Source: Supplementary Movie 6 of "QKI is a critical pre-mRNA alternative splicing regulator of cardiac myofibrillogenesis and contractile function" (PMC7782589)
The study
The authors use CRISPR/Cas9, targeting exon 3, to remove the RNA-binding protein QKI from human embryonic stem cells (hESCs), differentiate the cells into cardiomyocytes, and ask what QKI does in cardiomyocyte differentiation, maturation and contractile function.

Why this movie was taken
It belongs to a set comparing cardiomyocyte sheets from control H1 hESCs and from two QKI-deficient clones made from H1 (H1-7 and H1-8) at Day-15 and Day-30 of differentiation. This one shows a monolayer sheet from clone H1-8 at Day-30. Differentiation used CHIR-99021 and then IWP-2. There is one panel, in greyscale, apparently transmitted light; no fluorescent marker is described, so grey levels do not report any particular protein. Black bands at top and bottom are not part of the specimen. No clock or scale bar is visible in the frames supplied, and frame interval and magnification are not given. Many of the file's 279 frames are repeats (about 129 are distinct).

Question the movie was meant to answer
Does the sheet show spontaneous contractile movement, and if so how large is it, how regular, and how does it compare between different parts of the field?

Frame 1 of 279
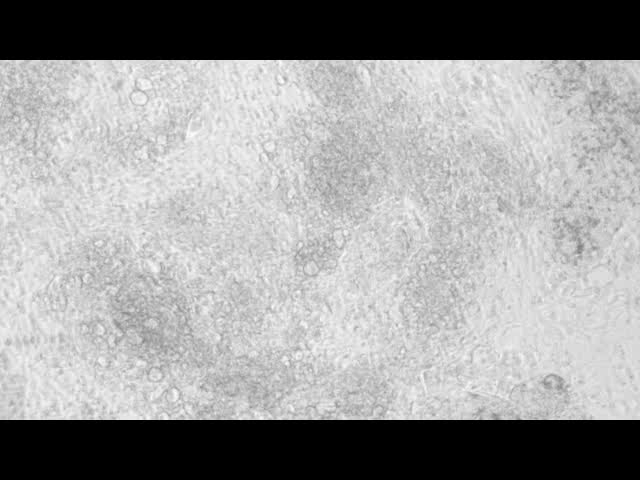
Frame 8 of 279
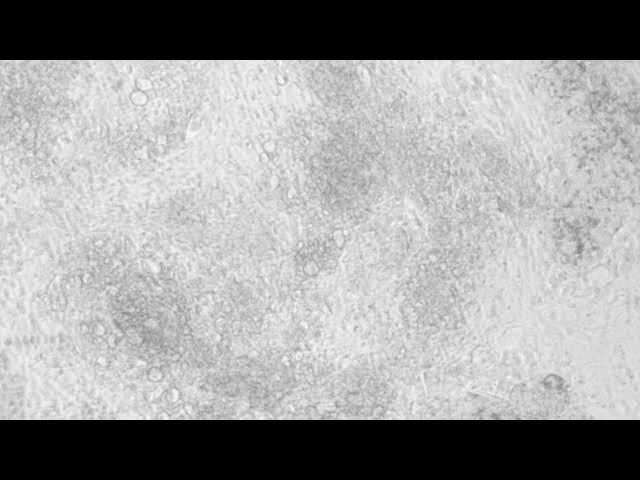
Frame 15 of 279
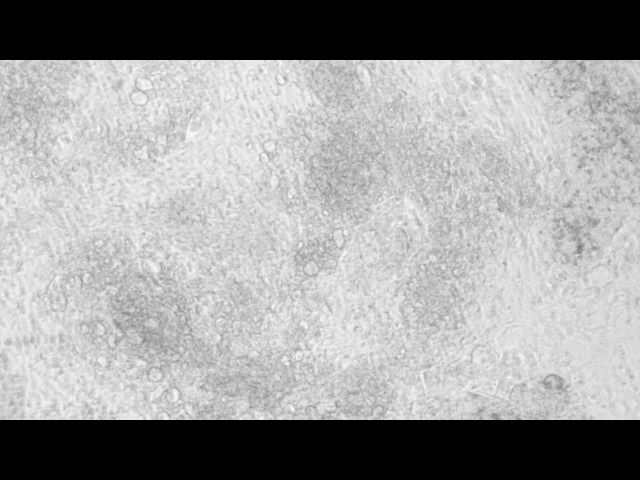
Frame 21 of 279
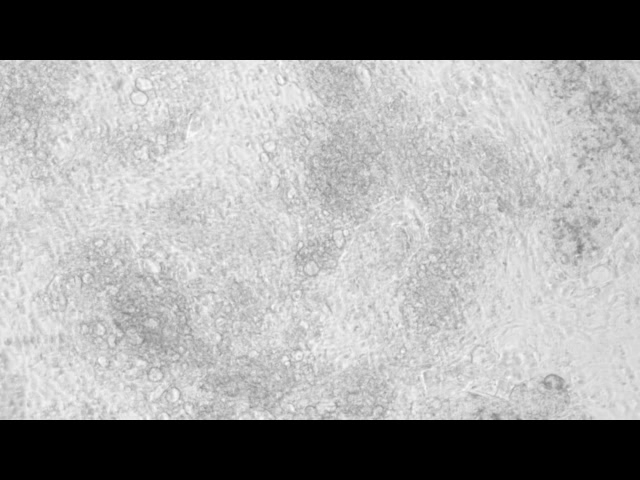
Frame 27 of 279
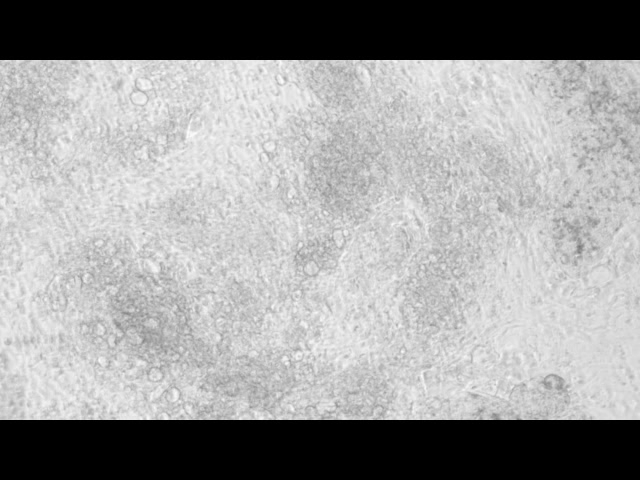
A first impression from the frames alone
Separate contractile islands share one rhythm across tissue that barely moves. The notes' tracking shows that the islands contract in every beat at the same interval, with the central patch leading by a frame or two, although much of the tissue between them shows little movement. Uncoupled islands with their own pacemakers would be expected to drift in phase over eleven beats. Inference: the quiet tissue may hold cardiomyocytes that conduct excitation through gap junctions but have sarcomeres too poor to pull, so excitation would outlast contraction after QKI loss. Alternatives are a pacemaker outside the field, a conducting path in a deeper layer, or passive pulling of one island by another.

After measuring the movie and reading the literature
Weakly beating heart-cell patches keep one shared rhythm
In one film of a human heart-cell sheet lacking QKI, six faintly twitching areas keep fixed timing to each other, but faint beat-locked motion links them, so the film does not show electrical spread through tissue that has lost contraction.

The decisive test, voltage or calcium over the quiet tissue, cannot be run on a transmitted-light movie, so the proposed mechanism is untested. What follows concerns one field of one sheet.

The paper describes Day-30 sheets without QKI as nearly non-beating, and captions this one weak and asynchronized (caption list). The first reader saw islands sharing one rhythm across tissue that barely moves, led by the central patch.

The rhythm is real. The centre beats 11 times, about 27 frames apart, at every phase of the 12-frame codec refresh, so compression does not create it. On refresh frames alone, 5 of 5 other moving areas hold their lag from the first half to the second, which independent pacemakers would be unlikely to do. Detection beat by beat is less complete: 10 of 10 testable beats at the bottom, 8 of 10 in three areas, only 6 of 10 at bottom right.

The quiet break is not confirmed. About two thirds of the field carries faint beat-locked motion, partly spread by the analysis window. In 5 of 5 pairs, the centre connects to another area by a route moving more than permuted data allow (p=0.003), although the route to the bottom is only about 0.05 px. Still pockets exist, but signals could go round them. The faint bridges may be active muscle, elastic pull or smoothing.

Leadership is partly wrong. The centre precedes 4 of 5 areas, but the bottom-left corner precedes the centre by 3.5 frames (2.1-5.0) and in 9 of 10 beats.

Some measurements went against coupling: beat-interval correlations ranged from -0.65 to 0.57, all-frame lags grew late in weak areas, and one of six tested sites showed no convergence. Frozen blocks probably explain the first two, since refresh-frame lags are steady.

Two of five other movies, both Day-15 knockouts, show one dominant rhythm with quieter patches; the only other Day-30 knockout movie is too still to test. Controls share a rhythm too, so this is not specific to QKI loss.

I favour an electrically coupled sheet with uneven visible motion (0.65), as reported in wild-type monolayers; motion order need not follow excitation. Conduction by non-pulling cardiomyocytes (0.13) is not excluded, given lost sarcomeres and longer excitation-contraction delay. Bridging by non-muscle cells (0.12; known) is about as likely, because only about 45% of H1-8 cells were TNNT2-positive at Day-15. What remains new is small: a sheet captioned asynchronized keeps one rhythm.

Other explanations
1. Quiet cardiomyocytes conduct but cannot pull (reader's inference): 0.13. For: disorganised sarcomeres and low ACTN2, TNNT2, TNNI3 in H1-8 at Day-15; a measurable excitation-contraction delay in H1-8. Against: faintly moving routes go round the still pockets; cell type in the gaps unknown.
2. Non-muscle cells bridge electrically: 0.12. For: only about 45% TNNT2-positive in H1-8 versus about 80% in H1 at Day-15, read from Supplementary Fig. 4C, so non-cardiomyocytes are likely plentiful; bridging known in culture. Against: not identified in this field; Day-15 not Day-30.
3. Passive pulling alone: 0.07. For: centre and granular area converge on one spot and may be one unit. Against: bottom has its own convergence, and bottom left moves first.
4. Independent pacemakers at matching rates: 0.02. Against: no lag drift between halves.
5. Codec as source of the rhythm: 0.01. Against: onsets sweep the refresh cycle. It does distort lags and exaggerate stillness.

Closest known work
Nearest: PMC9299844 (opened): hiPSC-CM monolayers on rigid surfaces start contraction in near synchrony and move very unevenly over about 100 um despite homogeneous action potentials. Same: shared timing, uneven motion. Differs: wild-type cells, voltage measured. What is left as new: only that a QKI-deficient Day-30 sheet captioned asynchronized keeps one rhythm, in one field.
PMC7511828 (opened): excitation spreads one way but contraction starts at several sites; motion order need not follow excitation. Healthy sheets, electrodes.
PMC3123623 (opened): mouse cardiomyocyte networks synchronised through fibroblasts on a chip; here the bridge is unknown.
PMC10202634 (opened, passages): QKI loss disrupts sarcomeres in mouse heart; no sheet synchrony in passages read.
PMC8178324 (abstract opening only): synchronous beating in cardiomyocyte clusters.

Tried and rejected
Codec refresh as source of the rhythm (onsets not locked to 12 frames). Beat-interval correlation as coupling test: came out unsupportive (r -0.65 to 0.57); onsets are blurred by frozen blocks, and interval jitter could come from dropped frames. All-frame lag maps as timing evidence: inflated, and drift late in weak areas. Ridge and top-left bright spots as fast beaters: about 4-frame jitter with slow drift, read as floating debris (inference). Movie 5 as repeat: not usable. Gap width and beat rate in real units: no scale or clock.

